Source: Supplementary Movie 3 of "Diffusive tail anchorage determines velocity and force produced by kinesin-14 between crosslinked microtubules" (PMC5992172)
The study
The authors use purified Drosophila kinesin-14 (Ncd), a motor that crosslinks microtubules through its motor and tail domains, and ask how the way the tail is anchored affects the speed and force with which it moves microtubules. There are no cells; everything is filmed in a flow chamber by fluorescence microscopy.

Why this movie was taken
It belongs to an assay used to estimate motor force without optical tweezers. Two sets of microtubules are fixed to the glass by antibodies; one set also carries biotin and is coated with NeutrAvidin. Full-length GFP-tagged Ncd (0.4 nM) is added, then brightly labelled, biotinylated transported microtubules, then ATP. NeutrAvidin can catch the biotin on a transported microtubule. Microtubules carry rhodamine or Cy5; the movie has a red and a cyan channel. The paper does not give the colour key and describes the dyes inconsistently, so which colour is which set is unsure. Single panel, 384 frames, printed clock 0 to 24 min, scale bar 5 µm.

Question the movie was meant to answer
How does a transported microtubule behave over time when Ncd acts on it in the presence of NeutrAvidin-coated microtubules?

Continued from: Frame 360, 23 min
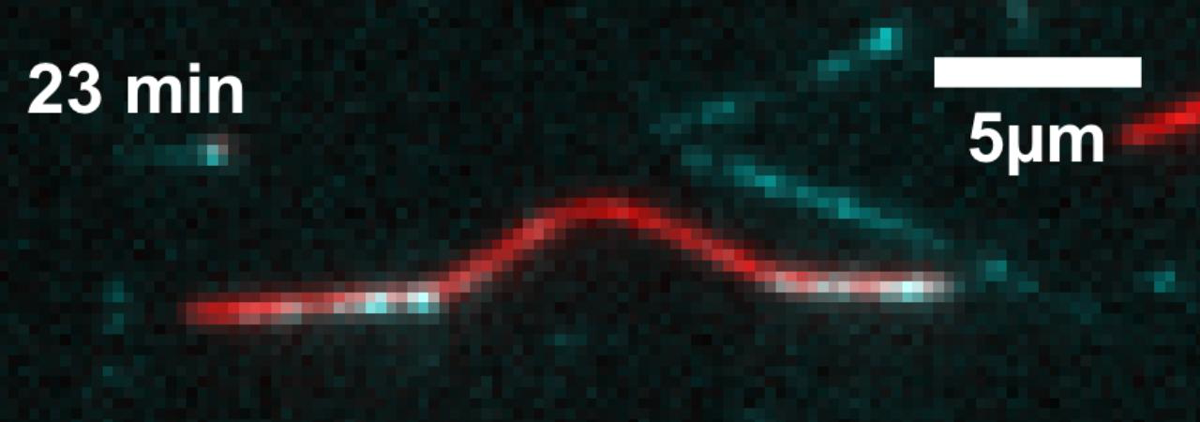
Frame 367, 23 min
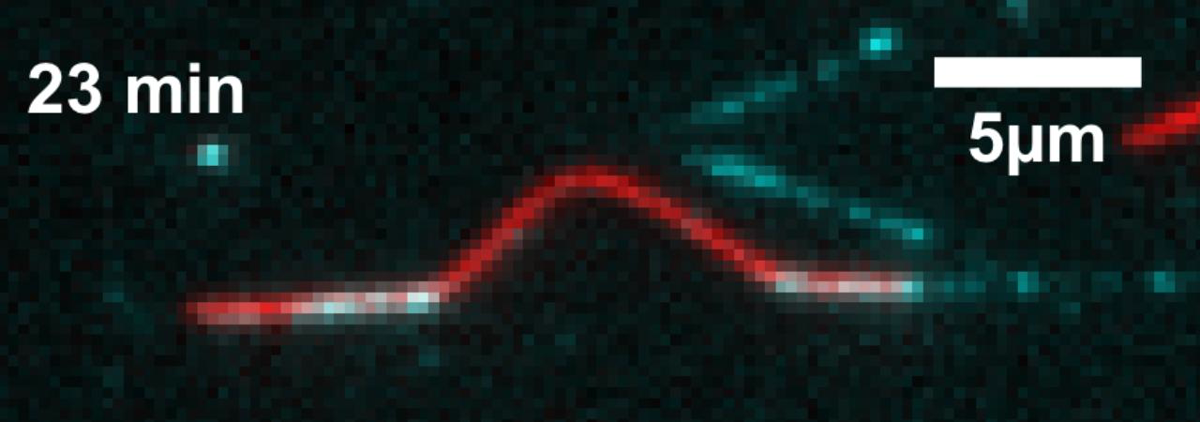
Ncd keeps feeding the long microtubule into its far-end hold without visible back-slip. The near tip advances another 0.8 to 0.9 µm in about 26 seconds, slightly more of it in the first half, for an average of roughly 30 nm/s. That is within the range of freely sliding filaments in the paper's companion movie, so the bent filament now resists the motors only mildly. The far tip stays fixed, and the arch rises from about 1.9 to 2.6 µm, absorbing roughly the length supplied. A growing arch at this speed fits motors working past the buckling threshold, so their tails still hold well enough for net transport.

A dim, patchy second-dye line is visible beyond the retreating tip, in line with the overlap, so the track extends outward. It is much dimmer than the overlap, as expected if Ncd-GFP gathers where two microtubules lie together and leaves once they part.

The overlap has shortened from about 4.5 to 3.5 µm with its inner edge nearly unchanged, probably leaving less room for motors. The far hold barely yields, which suits NeutrAvidin capture but does not exclude Ncd locking a parallel overlap.

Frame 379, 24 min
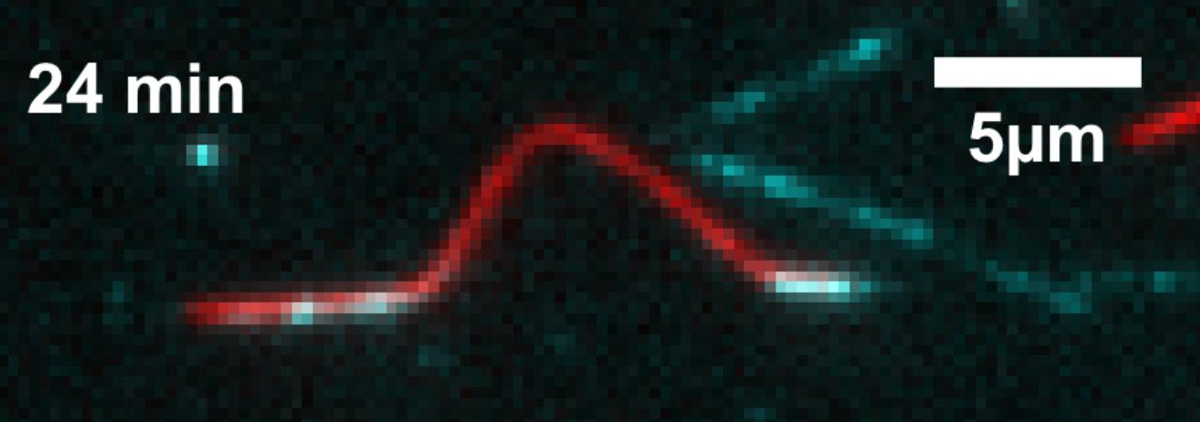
Ncd keeps winning at the near end: the tip slides inward by roughly 1.5 µm in under a minute, and the arch rises from about 2.6 to 3.7 µm. The push is uneven. The tip advances about 0.4 µm in the first ten seconds, nearly stalls for half a minute, then jumps about 0.7 µm within about four seconds. That is at least 150 nm/s, faster than almost all the sliding in the paper's companion movie, so a sudden release, perhaps of an opposing crosslink, fits better than steady stepping. The overlap has shrunk from about 3.5 to 2.1 µm. Its second-dye signal keeps nearly the same brightness per length, so total Ncd-GFP there probably falls with the overlap, and the tip's progress does not visibly depend on it.

The far tip still does not move, but the arch's foot creeps about 0.3 µm into the held segment, then peels back about 0.4 µm more during the jump. Bending probably pries off the innermost crosslinks while bonds further out resist. NeutrAvidin capture would fit this, and so would a row of Ncd crosslinks.

Beyond the near tip, the in-line track remains as a dim line. The lower neighbouring filament crosses it at an angle further out, with a bright spot at the crossing.

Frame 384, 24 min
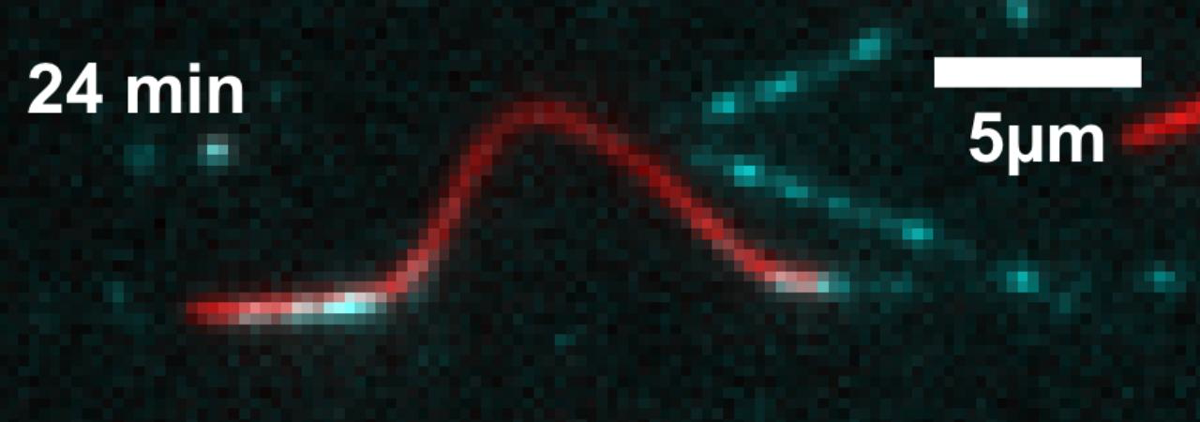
Ncd drives the long microtubule further into its hold, and the bending filament pries open more of the inner part of that hold before the movie ends. The arch's foot peels back about 0.8 µm, mostly in the first four seconds, while the near tip advances only about 0.1 µm. The foot then almost stops, and the tip slides inward, for a total of about 0.5 µm in 19 seconds. The arch rises from about 3.7 to 4.2 µm, and its top dims, probably as it lifts away from the glass.

The far tip never moves, so a little over 4 µm still resists. NeutrAvidin capture there would explain this, but Ncd locking a parallel overlap could do the same.

Second-dye signal appears dimly along the freshly lifted flank, while only a faint trace stays on the glass where the patch had been bright. Ncd-GFP is therefore probably concentrated where two microtubules lie together and mostly leaves or spreads out when they part. Beyond the near tip, the dim in-line signal continues for about 2 µm. The remaining overlap, about 1.5 µm, still supports roughly 25 nm/s, so slipping tails do not prevent net pushing.

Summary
Ncd's motor heads pull on one microtubule while its weakly bound tail holds another, so net force depends on the tail not slipping away. Here a microtubule about 20 µm long lies across two second-dye patches with a mostly bare stretch between them.

It shifted about 0.4 µm as a block by 1.5 min, stopped, then crept back by a similar amount between about 8 and 13 min. Shifts this small could include an offset between the dye channels. From then on the far tip did not move. Meanwhile the bare stretch lengthened from about 6 to 8 µm, the middle began to fluctuate more, and the near tip slowly shortened without a matching buckle.

A bow began near 21 min and became a clear buckle at 22 min. By the end the near tip had slid inward a further 3.5 µm or so, raising an arch about 4.2 µm high and peeling the innermost 1.5 µm or so off the far hold. Ncd is the likely driver, probably working as a team.

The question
The transported microtubule is nearly stalled for most of the movie, then buckles progressively while its far segment stays held. The movie answers clearly for this filament's behaviour but only partly for its cause. The 0, 8 and 15 min frames show the long, nearly straight stall; the 22 and 24 min frames show the near tip advancing, the bare stretch arching and the far tip fixed.

That pattern shows compressive force. The arch's shape, with persistence lengths of 1 to 5 mm (PMC8866476), implies roughly 2 to 9 pN at 22 min and about 1 to 4 pN at the end, so the load falls as the arch grows. Other work puts several Ncd motors in overlaps below 1 pN (PMC7244531), which favours the low end. NeutrAvidin capture is the hold the assay was built to give, but the movie does not show it: NeutrAvidin and filament polarity are not identified, and there is no control without NeutrAvidin. In other work, Ncd locking a parallel overlap at one end was enough to make the middle of a filament loop (PMC7244531). This is one filament, and it never tears free.

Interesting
First, the microtubule waits about 20 min before buckling within a few. The unsupported stretch lengthens over that time, which alone should roughly halve the buckling load, so loss of crosslinks or track ends may set the delay. Ncd build-up or failure of an opposing crosslink could also contribute. The lengthening is measured, its role a guess. Marking track ends with a dye clearly separate from GFP would test it.

Second, sliding continues at roughly 15 to 35 nm/s on average, with one jump of at least 150 nm/s, while the near overlap shrinks from about 5 to 1.5 µm. Moving filaments in the companion movie typically reach 40 nm/s. Signal per length in the overlap hardly changes, so fewer motors seem to push as fast, perhaps because a buckled filament resists little. I am fairly sure of the movement, less sure why. Calibrated GFP counts with curvature-based force estimates would help.

Third, the far hold peels from its inner edge and then almost stops. Where the filaments part, at both ends, the second-dye signal drops sharply. In the companion movie the same signal rises where filaments overlap, so it is probably largely Ncd-GFP that gathers in overlaps. Bending may pry off crosslinks until it meets a stronger bond. The peeling is clear, the bond type is not. Labelled NeutrAvidin and biotin-free transported filaments as a control would identify it.

